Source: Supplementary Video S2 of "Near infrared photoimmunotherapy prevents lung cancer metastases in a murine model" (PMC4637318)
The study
The authors test near infrared photoimmunotherapy (NIR-PIT), in which an antibody carrying the light-activated dye IR700 binds target cells that are then exposed to near infrared light, in cultured mouse 3T3 cells and in a mouse model of lung metastasis.

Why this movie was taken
It is part of the basic description of NIR-PIT in 2D culture. The cell is a 3T3 mouse fibroblast engineered to express HER2, luciferase and GFP, incubated for 6 h with trastuzumab-IR700 (anti-HER2). Propidium iodide (PI) in the medium stains nucleic acids in cells whose membrane lets it in. Greyscale, single panel, 300 frames, about 25 min in total; the frame interval is not stated for this movie, and there is no clock or scale bar. Flashing light is the NIR irradiation (2 J/cm2). The first frame is a transmitted-light (DIC) view and the last a fluorescence view; the listing describes S2 as PI fluorescence and the companion S1 as DIC. The file number fits S2, but it is unsure why a DIC frame is included.

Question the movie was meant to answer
Does the PI signal of a cell carrying the antibody-dye conjugate change around NIR exposure, and if so when and where?

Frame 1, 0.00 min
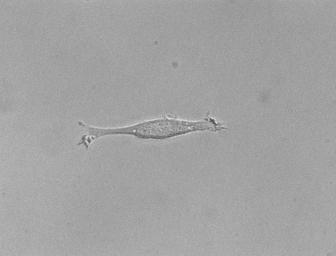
A single 3T3 fibroblast, engineered to display the receptor HER2, is spread on the culture surface with its membrane still apparently working as a barrier. That membrane normally keeps ions, water and large charged molecules in balance between cytoplasm and medium, while actin and adhesions hold the cell stretched. After 6 h with trastuzumab-IR700, HER2 at the surface should carry the dye, and some conjugate has probably been internalised into endosomes and lysosomes; neither pool is visible here.

The experiment asks whether exciting the dye breaches this barrier. Propidium iodide is the test: an intact membrane excludes it, but once inside it binds DNA and RNA and fluoresces far more strongly. In other NIR-PIT work, target cells swell, bleb and lose membrane integrity within minutes of light.

For now the cell looks healthy: it keeps a bipolar spindle shape, with a thin drawn-out process, a smooth outline and a granular, organelle-rich centre. The irregular, high-contrast folds at both ends, and a smaller one along the cell body, are probably actin-driven ruffles, which would mean an energised, motile cell. There are no blebs or ballooning. This is a transmitted-light view, so it cannot show PI directly; exclusion is inferred from the intact shape.

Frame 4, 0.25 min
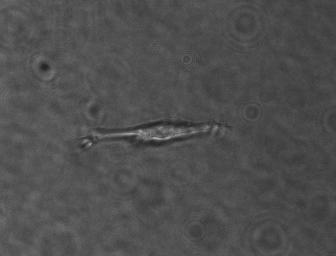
The fibroblast is now almost certainly receiving its near infrared light, which should excite the IR700 carried on HER2 at its surface. After two dark fluorescence frames the whole field suddenly lights up and the cell stands in outline among interference rings, as expected if the lamp shines through the cell into the camera; this is the listed flash. In other work the excited dye sheds its water-soluble ligands, turns hydrophobic and aggregates with its antibody, which damages the membrane carrying it (PMC9523356).

The dark frames before the flash give a pre-light baseline. Only a very faint glow lay over the body on the side toward the thin process, probably GFP spillover or autofluorescence, so the membrane was still keeping nearly all propidium iodide out.

The cell has not yet answered in its shape: it keeps the bipolar spindle, anchored at both ends, with no swelling or blebs. The bright band along the thin process and one margin of the body is transmitted lamp light bent by the cell's thickness, so it is not PI entry.

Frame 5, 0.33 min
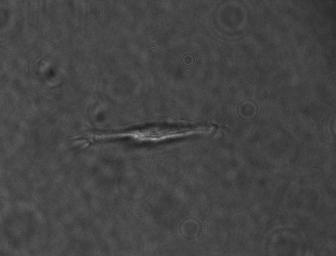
The fibroblast is still under the near infrared flash, and after roughly five seconds of light it has not visibly changed shape. The cell body has neither rounded nor swollen, no blebs rise from its margin, and both ends remain anchored. In other work 3T3 cells carrying this conjugate kept swelling for minutes after only five seconds of light (PMC5354669), so photochemical damage may already be done while its osmotic result is still too small to see.

The folds at the tip of the thin process look splayed into a fan of fine ridges, but the same blur has softened the granular body, so this is not firm evidence of ruffle movement. The cell's outline and out-of-focus specks shift in opposite directions, as they would if the lamp's angle changed, so this is not migration either.

The bright band along the body is again lamp light following the cell's edge; PI entry cannot be judged while the flash swamps its signal.

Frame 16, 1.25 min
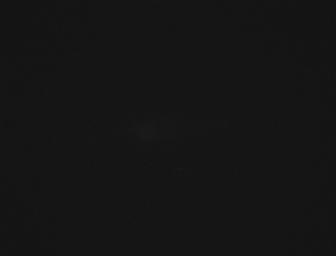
The fibroblast's membrane has probably begun to admit propidium iodide, about half a minute after the near infrared flash ended. When the dark fluorescence view returns, the glow over the body is at first no stronger than before the light. From about 0.9 min it rises in small steps, and by now it stands at roughly two and a half to three times its pre-light level above the surrounding medium. The signal is still close to the camera's floor, so the exact onset is uncertain by several frames.

This timing fits a membrane made leaky by the photoactivated conjugate: the flash itself produced no immediate jump, and a small charged dye must first cross the damaged membrane and bind RNA or DNA. GFP spillover or autofluorescence probably supplies the starting glow, but those sources would not be expected to grow.

The glow is strongest on the side of the body toward the thin process, with a weaker trace along the body toward the other arm. It is too weak to resolve a nucleus, and swelling cannot be followed in this view.

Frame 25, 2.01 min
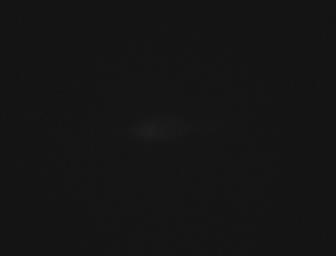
The fibroblast is slowly gaining fluorescence, probably because propidium iodide is crossing a membrane damaged by the near infrared flash, which ended about a minute and a half ago. Over about 45 seconds the glow above the medium roughly doubles in small steps, first on the side of the body toward the thin process and then along more of the body. The faint background dims meanwhile, so brighter illumination is an unlikely cause. GFP and autofluorescence may still supply the starting level, but stable sources would be expected to hold steady or bleach. Focus drift or light-induced autofluorescence could still contribute.

The gain is small in absolute terms, which would fit a slow leak better than a wide-open membrane. The brightest patch may be where RNA-rich cytoplasm or the nucleus lies, but no nuclear outline is resolved, and cell thickness would also brighten the centre. The glow still tapers toward both ends, giving no clear sign of rounding.

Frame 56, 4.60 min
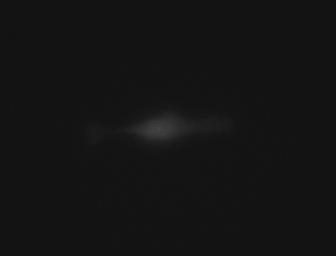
The fibroblast's membrane is now letting propidium iodide in steadily, and the dye is probably binding nucleic acid inside. Over about two and a half minutes the signal climbs about fivefold, doubling roughly once a minute, while the medium stays dark, so the gain belongs to the cell. This strengthens the leak reading: stable GFP or autofluorescence should not rise like this.

The cell also seems to have taken up water. The broader arm, which before the light was slender and ended in thin folds, is now a thicker finger, perhaps half again as wide, with a blunt end; blur in this view exaggerates the width. In other work light-treated 3T3 cells swell because water flows in along the osmotic gradient (PMC5354669). The thin process keeps its width and both ends stay in place, so the adhesions still hold.

PI is not confined to one entry point or to a sharply bounded nucleus. It fills the body, and weaker signal traces both arms to their tips; cytoplasmic RNA probably accounts for these. The peak has moved toward the middle of the body, where the nucleus probably lies, but thickness would also brighten it.

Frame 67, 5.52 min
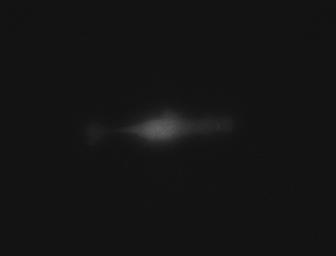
The fibroblast's membrane is still letting propidium iodide in, with no sign of resealing. Over about 55 seconds the body's signal above background rises by roughly 70%, in fairly even steps, while the medium stays dark. Had calcium-triggered repair closed the lesions, as happens in many wounded cells, the rise should flatten. Instead, entry probably remains limited by small or sparse openings: nucleic acid captures PI as it arrives, keeping free dye low and the inward gradient steep, with binding sites not yet saturated.

The leak is shared by the whole cell. The arms are dim, but in proportion they gain at least as much as the body, and the blunt end of the broader arm about doubles. Entry therefore seems spread over much of the surface rather than fed from one hole in the body. The body is brightest because the nucleus and the RNA around it hold most binding sites, or because it is thickest; no nuclear border appears.

The broader arm's end widens a little further, as expected if water is still entering. The small bulge on the body's margin was already present, so it is not evidence of a new bleb. Both ends stay anchored.

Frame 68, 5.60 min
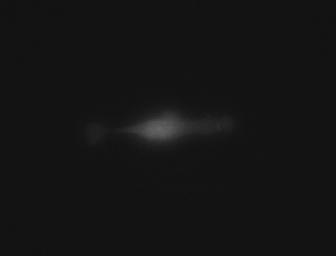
The fibroblast did not clearly change over these five seconds, which fits a leak that continues at its earlier pace. The body's signal is at most slightly stronger, about what the steady rise of the last minute would add in this time. Propidium iodide is probably still trickling in and being captured by nucleic acid. An abrupt, wide rupture should have produced a jump, and none is seen.

The bulge on the body's margin looks a little fuller and smoother, but it has not moved outward. Fine texture was lost across the body at the same moment, probably through video compression, so I would not read this as a growing bleb or as PI redistributing inside the cell. Both arms still run to their ends, so the cell appears to remain anchored. There is still no nuclear border.

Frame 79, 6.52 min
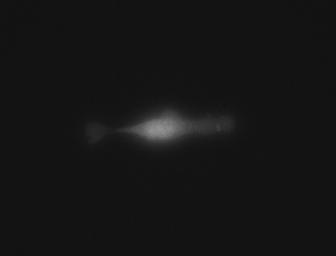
The fibroblast is still taking up propidium iodide without resealing, and the leak is at least keeping its pace. Over about 55 seconds the body's signal above background rises by roughly 60% in small, regular steps. The absolute gain is no smaller than in the preceding minute, so neither membrane repair nor saturation of binding sites is yet limiting the rise. The medium stays dark, as expected if PI brightens only once it binds nucleic acid.

PI fills body, bulge and arms almost in step, so it is not yet being drawn into one compartment. The ovoid zone of the body stands out more because everything is brighter; it probably holds the nucleus and the RNA-rich cytoplasm around it, with the marginal bulge thinner or poorer in RNA. The zone still tapers into the thin process, so a nuclear border is not established.

The broader arm gains slightly more than the body in proportion and its end looks round, probably a swollen, PI-filled tip. The end of the thin process is also easier to see and still in place, so the cell remains anchored despite its leak.

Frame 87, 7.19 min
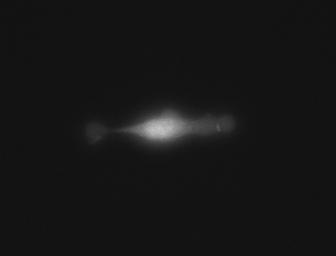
The fibroblast keeps admitting propidium iodide, and its membrane shows no sign of resealing. In about 40 seconds the body's signal above background rises by roughly 40%, in small steps and faster per second than before. A cell nearing saturation, or repairing its lesions, should slow down. The smooth climb still fits persistent small openings better than a sudden rupture.

Body and arms again rise together, so nucleus and cytoplasm still seem to be loading in parallel; no nuclear border is resolved. In the broader arm, a short transverse streak that was already faintly present has sharpened as the arm brightened. It is probably a fold or ridge holding more PI-stained cytoplasm, like the folds seen there in transmitted light, rather than a local entry site, since signal does not spread from it.

Beyond the streak the arm ends in a smooth, rounded knob, clearly wider than the thin folds seen there before the light, so it is probably a swollen tip or bleb filled by water entry. It widens only slightly in this interval, and the bulge on the body has not clearly advanced. Both ends stay in place.

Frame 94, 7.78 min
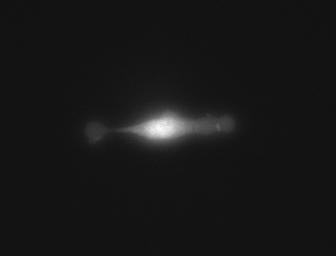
The fibroblast has probably ruptured locally, about seven minutes after the near infrared flash, spilling part of its contents on top of the slow leak. At about 7.36 min a diffuse cloud appears in one step outside the body, on the flank just beside the marginal bulge on the side toward the thin process, and within ten seconds it spreads wider and fainter into the medium. Stray light from a brighter cell should be symmetrical and grow steadily, whereas this cloud was one-sided and sudden. It could be PI-bound RNA or escaping GFP seen in this channel; in other work GFP left such cells once they burst (PMC5354669). A thin bleb ballooning out of focus is also possible. The bulge keeps its outline, so it does not seem to be what burst.

Within seconds the centre of the body begins to brighten about half again as fast as before, while the arms and the shoulder toward the thin process do not speed up comparably. A wider breach probably brings PI to the nucleus faster. Both arms stay in place.

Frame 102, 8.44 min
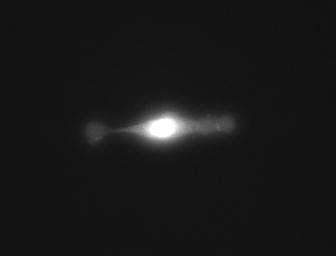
The fibroblast's nucleus has probably become the main sink for propidium iodide, as the dye reaches DNA faster than before the suspected rupture. Over about 40 seconds a compact oval core brightens steeply until it reaches the camera's limit, and the marginal bulge fades into the surrounding glow. A wider breach would admit more PI, which is small enough to pass through nuclear pores without the nuclear envelope breaking.

The cytoplasm is still loading too, but at its earlier pace. The rounded end of the broader arm gains about a fifth and the end of the thin process about 30%, with no acceleration like that of the core. Both ends therefore still hold their contents, so the spill at the body has not drained the cell as a whole.

I now favour nucleus over nucleus plus cytoplasm for this core, though clipping sharpens its edge and hides nucleoli, so its expansion is not swelling. The tapered outline persists, the cell remains attached, and no new cloud appears.

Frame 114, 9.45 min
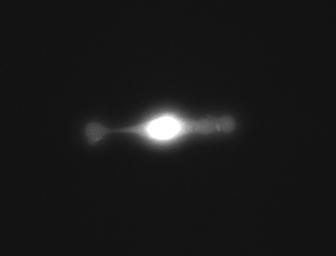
The fibroblast's nucleus is still accumulating propidium iodide, so its membrane has stayed open since the suspected rupture. The clipped oval core lengthens and widens by about a quarter, its area growing by half or more, in small, regular steps with no jump that would suggest a second rupture. The core was already at the camera's limit, so this spread mostly means that dimmer nuclear margins and surrounding glow have crossed that limit; it does not measure nuclear swelling or show whether DNA sites are filling up.

The two ends of the cell go on loading as well. The rounded end of the broader arm gains about a fifth and the end of the thin process about a third, so both are probably still sealed enough to keep their RNA while PI leaks in. The shoulder where the body tapers into the thin process behaves differently: it levels off and then dims slightly. Cytoplasm near the earlier spill may be losing soluble RNA or GFP, or passing PI to DNA.

Both ends remain in place, so the adhesions still seem to hold even with the barrier lost. No new cloud appears.

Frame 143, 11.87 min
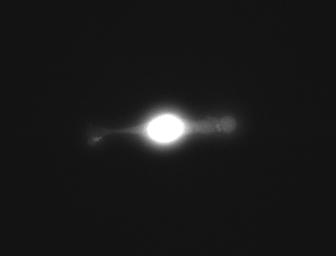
The fibroblast probably ruptures at both ends in turn, first at the tip of the thin process and then along the broader arm. At about 9.8 min faint signal appears abruptly in the medium on one side of the tip, with a weaker puff on the other side about 20 seconds later. The swollen, fan-shaped end then loses more than half its signal over two minutes, leaving a small bright streak at one edge. RNA with its bound propidium iodide, plus any GFP, is probably escaping while the lamella deflates; the streak may be folded membrane with trapped RNA.

The broader arm keeps brightening until about 11.3 min. Then a faint, one-sided halo steps up beside it, and within half a minute the arm dims by about a tenth and looks more granular, perhaps as soluble contents leave organelles behind. In other NIR-PIT work 3T3 cells also deform and burst at both ends of their long axis (PMC5732807).

The clipped nuclear core still grows in area by about 30%, mostly before about 10.9 min. That slowing may mean DNA sites are filling, but saturation prevents proof. Both ends stay in place, so this is not retraction.

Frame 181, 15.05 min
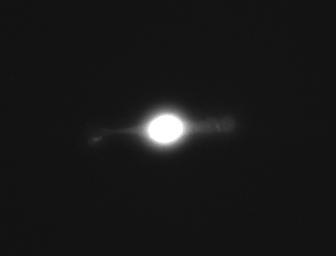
The fibroblast's cytoplasm is probably emptying along its whole length while its nucleus keeps its propidium iodide. Over about three minutes the broader arm fades steadily, its rounded end losing roughly half its signal, and the thin process and the streak at its tip dim too. With the membrane open at the body and at both ends, soluble RNA with its bound PI, and any GFP, could diffuse out; RNases freed in the dying cell might also destroy binding sites. The broader arm's end keeps its round outline as it fades, so the membrane there seems to persist as a perforated shell rather than collapse.

The nuclear core stops widening at about 12.5 min and then narrows slightly, mainly along the cell axis, where dimming cytoplasm overlaps it. Net PI gain has probably ended, and this is not good evidence of nuclear shrinkage. The glow flanking the core changes little, so uniform photobleaching explains the fading less well, although clipping hides the core itself. The arms fade in place, so the cell's remnant stays attached.

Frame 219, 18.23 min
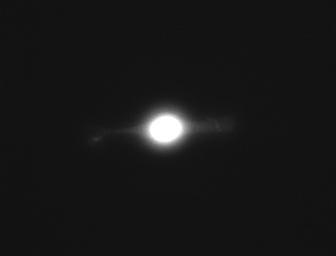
The fibroblast has probably passed its peak propidium iodide load and is now a stained nucleus inside a fading, leaky shell. Over about three minutes the rounded end of the broader arm loses almost half of its remaining signal, and the rest of that arm, the thin process and the streak at its tip lose about a quarter. The fading is gradual with no new cloud, which fits slow escape or breakdown of RNA; the faint grains left in the broader arm may be RNA held on organelles or cytoskeleton.

The clipped nuclear core loses roughly an eighth to a seventh of its area, now across the cell as well as along it, and the glow around it dims by about as much. My earlier explanation, dimming cytoplasm overlapping the core along the cell axis, is therefore no longer enough by itself. Loss of RNA around the nucleus or modest photobleaching could contribute, and true nuclear shrinkage cannot be excluded behind the clipping. The nucleus and both arms stay in place, so the remnant remains attached.

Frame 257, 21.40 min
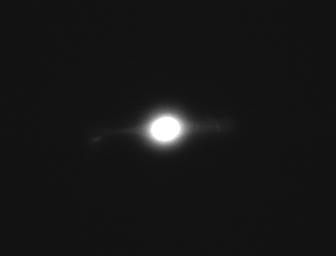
The fibroblast's nucleus is probably now losing propidium iodide fluorescence, rather than just its surroundings dimming. Over about three minutes the clipped core loses roughly a seventh of its area in small, regular steps, about equally along and across the cell and at about the same pace as in the previous interval. The halo around it loses nearly a fifth of its signal. Simple condensation of a nucleus keeping all its PI should leave that spread light largely unchanged, so falling emission fits better, although some real shrinkage may hide behind the clipping.

The broader arm, the thin process and the streak at its tip also fade further. Because nucleus and cytoplasm now decline together, photobleaching deserves more weight than I gave it at 15.05 min. Degradation or escape of nuclear RNA could add to it; DNA breakdown this early is possible but unsupported here.

The nucleus and faint arms stay in place, so the remnant remains attached. Nothing suggests membrane repair.

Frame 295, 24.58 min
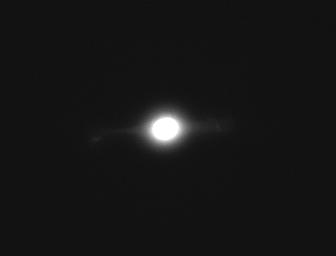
The dead fibroblast's nucleus continues its slow loss of propidium iodide fluorescence, with no new step in the death process. Over about three minutes the clipped core loses roughly a seventh of its area in small, regular steps and keeps its oval form. No bright fragments separate from it, so there is no sign of the nucleus breaking up as in late apoptosis, though clipping would hide chromatin texture.

The broader arm, the thin process and the streak at its tip fade a little further but stay in place. A decline shared by nucleus and cytoplasm still fits photobleaching, probably with some loss of RNA. Fresh PI should keep entering through the open membrane, so bleaching or loss of binding sites must be outpacing that exchange.

Over the whole movie, then, PI began to leak in throughout the cell about half a minute after the near infrared flash at 0.25–0.33 min. Its entry into the probable nucleus sped up at the suspected rupture of the body near 7.4 min, and the two ends ruptured later, near 9.8 and 11.4 min, after which the cytoplasm emptied.

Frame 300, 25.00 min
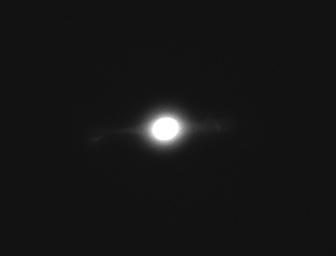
The fibroblast's remnant did not visibly change over these last 25 seconds: the propidium iodide-stained nucleus keeps its oval form, and traces of both arms and the streak at the thin process's tip stay in place. At the recent rate of decline, the clipped core should lose only about 2% of its area in this time, too little to separate from frame-to-frame flicker. The slow fade may therefore be continuing or levelling off.

The nucleus still holds far more signal than the cytoplasm about 17 minutes after the suspected rupture, as expected if DNA is the lasting sink for PI. The cell ends without fragmenting or detaching, which fits necrotic membrane failure better than late apoptosis. My word "dead" at 24.58 min is an inference from this prolonged loss of the membrane barrier, since PI does not measure metabolism or the ability to recover.

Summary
A fibroblast's plasma membrane keeps propidium iodide (PI) away from its nucleic acids, so PI fluorescence reports loss of that barrier. Before light this cell was spindle-shaped, ruffled and unswollen, with only a trace of fluorescence. At 0.25–0.33 min the near infrared flash lit the whole field. The glow stayed at its pre-light level until about 0.9 min, then climbed, doubling roughly each minute by 4.60 min. Body and arms rose in step, which fits a slow leak over much of the surface without resealing, and the broader arm thickened to a rounded end, probably by water entry. At about 7.36 min a diffuse cloud appeared beside the body, probably a local rupture, and the body's centre then brightened about half again as fast. Within a minute an oval core, probably the nucleus, reached the camera's limit. Both ends kept loading until smaller releases appeared at the thin process's tip (about 9.8 min) and beside the broader arm (about 11.4 min); each then faded, probably losing RNA or GFP. The core widened until about 12.5 min. From 15.05 to 25.00 min it lost nearly 40% of its clipped area, more likely through falling emission than nuclear shrinkage. The remnant stayed attached and did not fragment.

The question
Yes, PI signal changes after NIR exposure. Two fluorescence frames before the flash give a baseline; signal first exceeds it about half a minute after the light ends and is about two and a half to three times that level by 1.25 min. It appears first in the body on the side toward the thin process, then throughout body and arms, and from about 7.4 min increasingly in the probable nucleus, which dominates from 8.44. The onset is near the camera's floor, so it is uncertain by several frames. The order of events fits photoactivated trastuzumab-IR700 causing the leak, but one cell without light-only, conjugate-only or unlabelled controls cannot prove it.

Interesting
First, PI entry had two phases: a slow leak by the whole cell, then faster nuclear loading from the moment of the cloud. Small lesions may let in ions, water and a little PI until the membrane tears. I am confident of the change in rate, moderately of a tear. In other work 50 mM dextran prevented swelling after light (PMC5354669); if swelling causes the tear, dextran should abolish the cloud and the fast phase but spare the slow leak.

Second, the cell seems to have ruptured piece by piece, body first and the two ends two to four minutes later. In other work 3T3 cells burst preferentially at the peripheral free edge, at both ends of the long axis (PMC5732807), so the order here is unexpected. The body's release began near the small fold seen there at 0.00 min, and HER2 is enriched in protrusions of breast cancer cells (PMC5378417), so local dye load may matter as well as membrane tension. Confidence is moderate for serial release, low for the cause. Mapping IR700 before irradiation and comparing it with rupture sites in many cells would help.

Third, the early fluorescence peak (7.19 min) lies slightly nearer the thin process than the later core (15.05 min). Early signal may therefore be mainly perinuclear RNA or GFP spillover rather than nuclear. Confidence is low to moderate. A far-red nuclear marker, GFP-free cells and RNase treatment of permeabilised cells would separate these.

